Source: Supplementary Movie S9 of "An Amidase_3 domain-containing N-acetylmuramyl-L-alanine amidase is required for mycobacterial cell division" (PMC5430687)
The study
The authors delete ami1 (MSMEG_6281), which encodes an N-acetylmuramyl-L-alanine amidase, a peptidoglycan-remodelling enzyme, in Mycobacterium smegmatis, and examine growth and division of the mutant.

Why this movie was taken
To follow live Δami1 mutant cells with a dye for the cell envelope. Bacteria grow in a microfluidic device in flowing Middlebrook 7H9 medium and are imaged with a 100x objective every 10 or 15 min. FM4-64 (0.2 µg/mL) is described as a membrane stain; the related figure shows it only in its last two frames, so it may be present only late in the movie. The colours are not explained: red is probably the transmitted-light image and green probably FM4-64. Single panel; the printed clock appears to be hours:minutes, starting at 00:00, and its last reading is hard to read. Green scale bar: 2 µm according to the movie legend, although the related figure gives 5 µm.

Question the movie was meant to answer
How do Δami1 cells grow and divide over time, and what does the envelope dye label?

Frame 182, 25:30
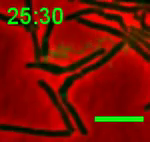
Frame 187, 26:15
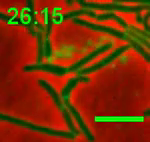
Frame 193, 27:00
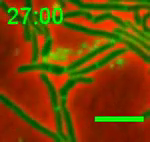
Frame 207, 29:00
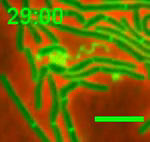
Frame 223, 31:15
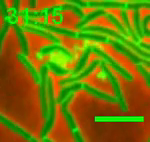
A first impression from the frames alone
New septa appear to bracket the founder's old, thick wall and cut it into short cells. Seen: three stretches stay thick and change little in length for many hours, while slender rods extend from them. Later labels and division features lie near the thick-to-thin transitions: the focus at the short segment's neck (25:45–26:15), the band on one side of the mid-cell thick part and the weaker spot on the other (26:15–28:30), the constriction at the spur's base (25:30–26:15), and the band at the old kink (from 27:00). Together with the earlier junctions, each old piece ends up flanked by division sites. Inference: a step in wall age, width or curvature may help place septa, leaving old wall in short cells while new wall forms long ones. The notes mention only the link between kink and division.

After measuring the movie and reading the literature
Septa near old thick wall; midcell mostly explains
In one lineage of a mycobacterial wall-enzyme mutant, four of six later division sites lie at the ends of the founder's thick old wall, but ordinary near-middle division of tip-growing cells predicts that about as well, and three narrowings visible early in the founder lie where the lineage later divided.

First, what could not be tested: there is no old-wall label, no dye before about frame 180, no measured wild-type founder and only one lineage. Cause is therefore inference.

Mycobacteria grow at their tips, so wall inherited by a cell is pushed inward between new ends. The reader saw three thick stretches of the founder survive with later septa near their ends, and suggested that the step between old and new wall helps to place septa.

The picture is partly right. The founder's body is 7-9 px wide, new rods about 4.5-6, and three thick pieces persist. Dye bands lie at the kink (from frame 182, earlier than stated) and around the middle piece, with a weak brief focus at the upper neck and a division at the spur. Four of six later sites lie within 5 px of an edge. The left middle band is inside thick wall, the third division is outside, and the first two septa cut through it. Equal bands form in thin rods.

The proposed refutation largely applies: five of the six lie at 0.42-0.52 of cell length. Near-midcell division gives 2.9 edge hits by chance (P=0.30); flat placement gives 1.9 (P=0.07). These are rough, with hand-set edges. Midcell does not explain the left middle band (0.31) or the cut freeing the upper cell (about a quarter, by eye).

A further check found three narrowings in the founder: a waist from frame 1, a mid dip in 11 of 12 sampled frames, and a second dip from frame 20. Three of three lie about where the lineage later divides. The two dips keep 24-26 px apart, as marks on non-growing wall should, but the waist-to-dip distance drifts from 15 to 23 px. They could be inherited troughs or early stalled septa; this movie cannot say. Four of six late sites were not traced to any founder narrowing.

Repetition is thin: S8 is the same cell; S7 shows a thick block with an edge ring by eye; S2 and S6 do not show it. The clocks of S8 and S9 disagree.

PMC6231781, opened by keyword, already describes old wall moving to midcell and cites pole-made deformations marking division sites; PMC3438161 reports midcell septa. The source paper's figures for this experiment, including S7 and S8, show shedding, rings and buds, not septa against old wall.

I conclude: one delta-ami1 lineage, a new case of known polar growth and near-midcell division, possibly at inherited narrowings. A septum-placing wall step is not excluded and not shown.

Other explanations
1. A wall-age, width or curvature step places septa (reader): about 12-15%. For: 4 of 6 within 5 px; S7 by eye. Against: P=0.30 under midcell; 2 of 6 miss; septa 1 and 2 cut thick wall; equal bands in thin rods.
2. The dips are early or stalled septa, so division makes the narrowing. Not separable here: the mutant keeps unresolved septa and no dye was present. This is a serious alternative to inherited troughs, including for the waist.
3. Overlap or stained debris: likely for some width peaks and possible for the weak upper focus, which lies near bright released material; unlikely for bands lasting many frames.
4. An effect specific to the mutant: untested.

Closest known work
Nearest opened: PMC6231781 (keyword passages): old wall moves to midcell in M. smegmatis; cites Eskandarian 2017 that envelope deformations made at the pole travel to midcell and mark future division, and speculates that aging wall helps localise the divisome. Left as new: a light-microscope example in delta-ami1, one lineage, with old wall ending in short pieces.
PMC3438161 (keyword passages): septum accurately at midcell; the null here.
PMC6978421 (keyword passages): AFM troughs and scars as surface marks.
Eskandarian 2017: not found, not read; known through citation.
PMC3566199: not opened; Corynebacterium site selection.

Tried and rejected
S8 as replicate: same cell. S2 as repeat: trunk stays thick and largely undivided with branches. S6 as control: no clear step at this resolution. First trace of the upper cell: clock text and overlap, so re-traced from the septum-1 pole. Edge test: hand-set edges, two approximate lengths, assumed midcell spread, six chosen events that are not independent and not all bands; rods without thick wall excluded. Narrowings found with one prominence threshold; no randomised control for their match to later septa.

